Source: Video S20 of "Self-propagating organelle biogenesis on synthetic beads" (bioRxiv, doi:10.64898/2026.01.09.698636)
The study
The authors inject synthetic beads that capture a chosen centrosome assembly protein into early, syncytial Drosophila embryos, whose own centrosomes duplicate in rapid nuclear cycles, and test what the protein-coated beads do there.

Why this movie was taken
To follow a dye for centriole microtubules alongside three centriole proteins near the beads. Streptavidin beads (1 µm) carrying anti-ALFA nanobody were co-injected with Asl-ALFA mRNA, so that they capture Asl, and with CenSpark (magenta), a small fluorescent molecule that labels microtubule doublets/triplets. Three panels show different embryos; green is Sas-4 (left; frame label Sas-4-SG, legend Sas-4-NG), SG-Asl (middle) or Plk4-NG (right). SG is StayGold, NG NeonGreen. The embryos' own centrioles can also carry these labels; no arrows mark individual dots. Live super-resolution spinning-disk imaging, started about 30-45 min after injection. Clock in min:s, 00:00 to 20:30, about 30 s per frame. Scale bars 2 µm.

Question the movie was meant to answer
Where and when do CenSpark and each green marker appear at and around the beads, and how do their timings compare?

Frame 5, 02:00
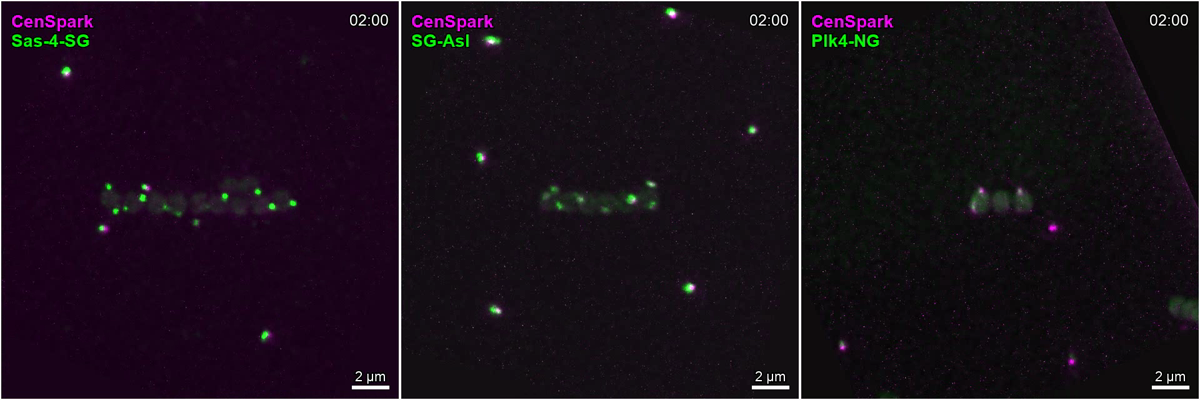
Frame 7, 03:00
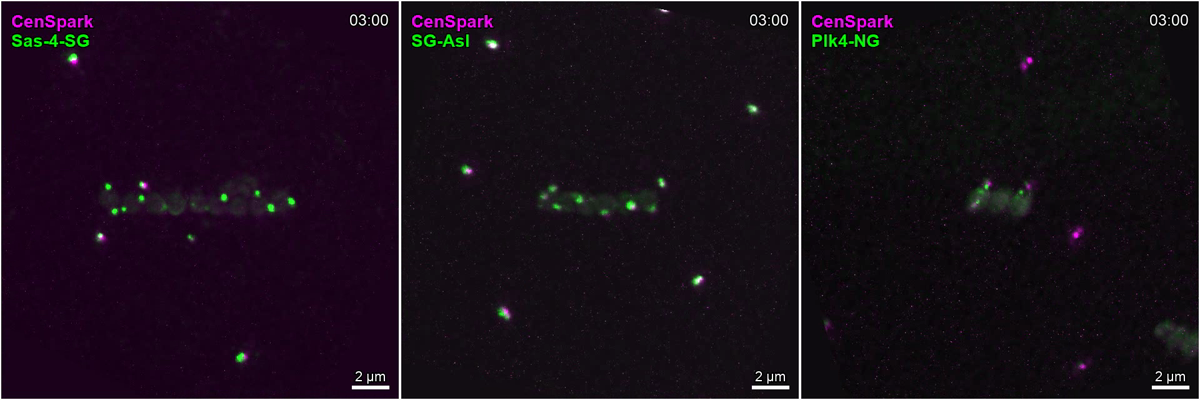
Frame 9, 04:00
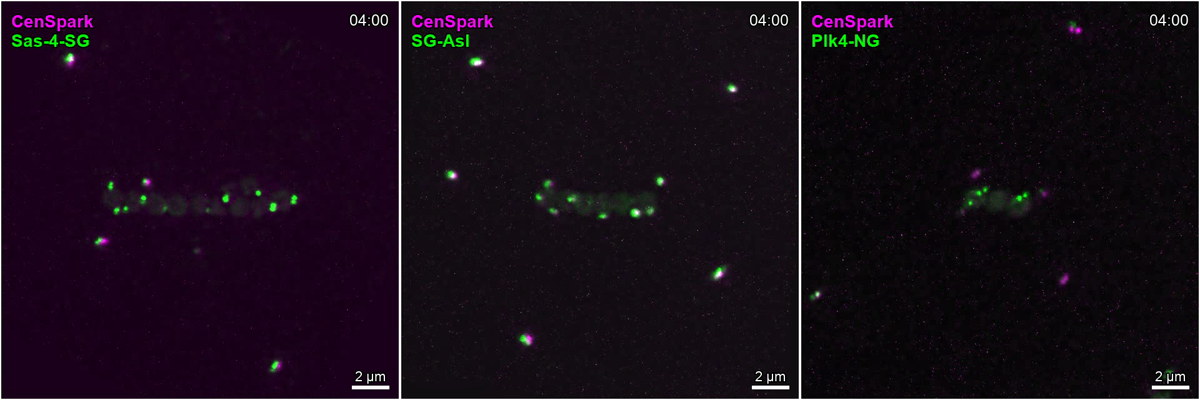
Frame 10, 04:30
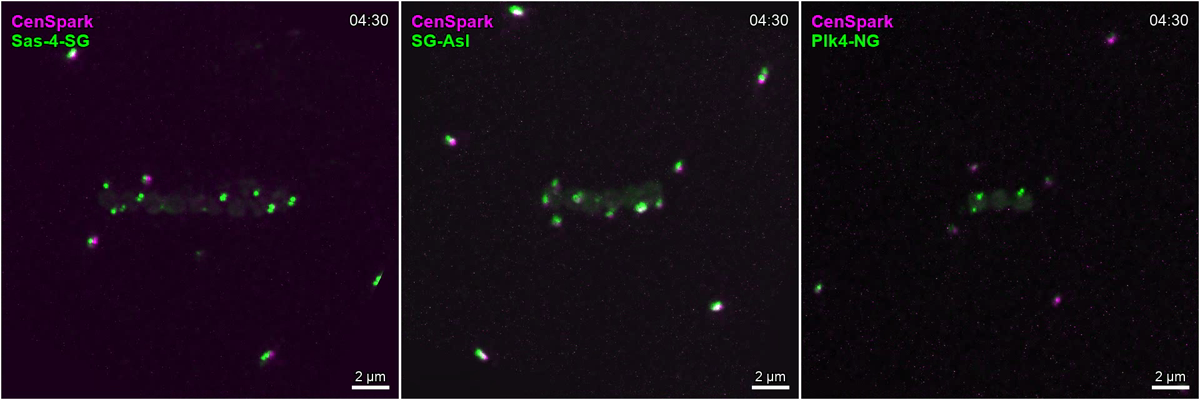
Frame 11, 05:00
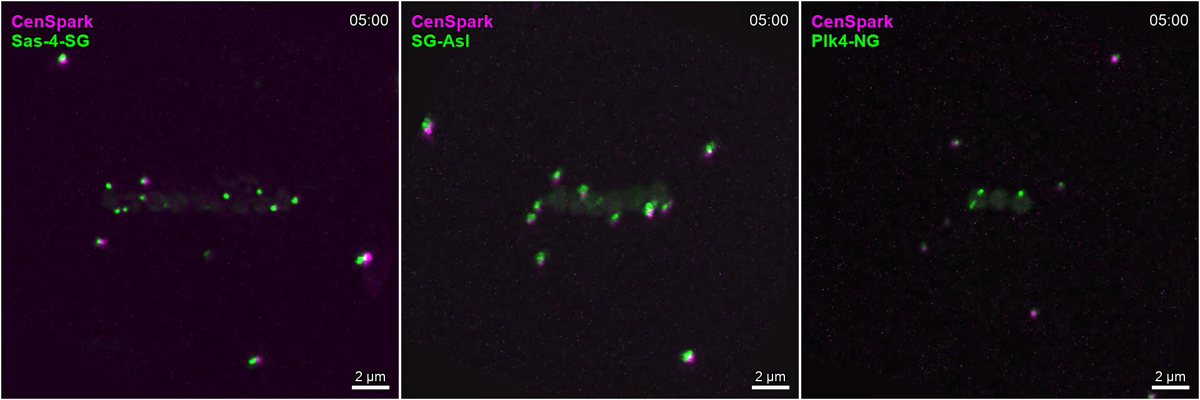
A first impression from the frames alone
The second generation of Asl foci forms at nearly the same bead positions as the first. Compared by eye along the aligned chain, the pattern at 02:00 and at 17:00 matches almost focus for focus: a cluster of about three at one end, one on the next bead, one on the lower side near mid-chain, a bright one on the penultimate bead, and an upper/lower pair on the far end bead. Between them, around 09:00-10:30, the chain is mostly haze with a few weak patches. The notes describe renewed recruitment but not a return to the same sites. A site that remembers its position would suggest a retained seed, such as a local Asl patch, residual Ana2/Sas-6 or bound Plk4, rather than symmetry breaking from scratch each round. Fixed defects in the bead coating or contacts between beads could produce the same map without any memory.

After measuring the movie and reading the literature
Beads rebuild centriole-like particles near the same spots
On one chain of protein-coated beads in a fly embryo, all eight spots of a second round of centriole-like particles formed within half a bead width of the eight first-round spots, and four other chains show mostly the same reuse, but what marks the spots is untested.

The decisive tests of cause (bleaching or ablating a site, 3D registration, Plk4 and Asl on one chain) could not be run. What follows separates what is seen from what is inferred.

Seen. In the Asl chain, 8 of 8 foci at 02:00 have a partner at 17:00, all within half a bead width (mean 4.4 px; same-bead random placement 10.9, best of 4000 4.9). By f18 all eight first foci have left and the chain carries only haze; foci return from f26. Flipped or shifted chains match far worse. The frame pair was picked by eye; f3 against f33/34 matches poorly, and the roll-independent axial test is modest, with 4.4% of controls as good.

The same reuse appears on four other chains, one per embryo: Plk4 3 of 3 sites, Sas-4 6 of 6 at first appearance and 5 of 6 later, Sas-6 in S18 5 of 6 dots, one being new, and Plk4 in S17 3 of 4 then 4 of 4 axial peaks, though round one to three is weak.

Inferred. Asl itself is a poor candidate for the memory: 6 of 8 sites do not stand out in the gap. In S18, 4 of 5 leaving Sas-6 dots are replaced within a frame or two by a dot beneath or beside them, as if the bead were a mother centriole that starts again on separation. In the Plk4 panel one site keeps its dot in 38 of 39 frames through two departures. But the other two Plk4 sites fall below threshold, one of them during the second departure, and most Sas-4 sites refill after a visible gap. A retained seed is therefore the best explanation at about 50%, and a fixed bias of the bead surface, at about 35%, remains open. The S17 coat profile predicts dots poorly (r 0.25-0.35), but that test is insensitive. A daughter left on the bead and a Plk4 patch cannot be told apart.

The preprint calls Plk4 dots the sites of CLiP assembly and plots their pulses (Fig 5E,G); I found no statement that positions are reused. The nearest paper opened, PMC7327525, describes a Plk4 hub at the daughter's base in natural centrioles; PMC10659181 allows substrate bias; PMC8767211 shows site choice set by the nuclear envelope. What is left as new, after a limited search, is positional reuse between rounds on an artificial surface.

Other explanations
1. Fixed unevenness of bead surface or coat (about 35%). For: explains the same map without memory, and refilling after visible gaps. Against: S17 Asl-mCh coat profile predicts Plk4 dots poorly (r 0.25, 0.35; 11-14% of controls do as well), and 4 of 5 Sas-6 dots in S18 reappear just as the old one leaves. Not excluded: the test is one-dimensional, one chain.
2. A daughter of the attached CLiP stays on the bead (a subform of the best explanation, not separable here). For: paired green dots in Plk4 f7-9 and S18 f14-15.
3. Bead geometry or contacts alone (about 10%). Against: same-bead random, flipped and bead-shifted controls match worse. Direct distance to contacts was not measured.
4. First-round foci stayed and re-brightened in the Asl panel: rejected, 8 of 8 leave by f18 (by eye).
5. Chance or frame picking (about 5%): nearby frame pairs and other chains agree, but selection inflates significance.

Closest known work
Nearest opened: PMC7327525 (passages): in fly embryos Plk4 is a ring only briefly in late mitosis and otherwise one hub at the base of the growing daughter, oscillating each cycle. Same: local hub and pulses. Left as new: successive rounds at the same position, on an artificial surface.
Source preprint (opened, passages): dots are assembly sites and pulse; no positional comparison.
PMC10659181 (opened, passages): Turing model started from random noise; says spacing is influenced by substrate inhomogeneities, which suits rival 1. No memory between cycles in the passages read.
PMC8767211 (opened, passages): daughters form preferentially on the side facing the nuclear envelope; non-random, but by an external cue.
PMC4046630, PMC4560806 (abstracts only): Asl licensing of daughters; disengagement and daughter maturation license reduplication.

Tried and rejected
Asl haze as the memory: 2 of 8 sites only, not established. Coat unevenness: weak predictor in one chain, not excluded. Mirror, rotation and bead-shift controls: worse match. Splice or repeat artefact: none found. Continuous Plk4 at every site: rejected, 1 of 3. Automated scale-bar reading failed, so um values are approximate. Sas-4 sites were listed by hand and no random-placement test was run on S18. The S18 delta738-851 chain bends and was only viewed.

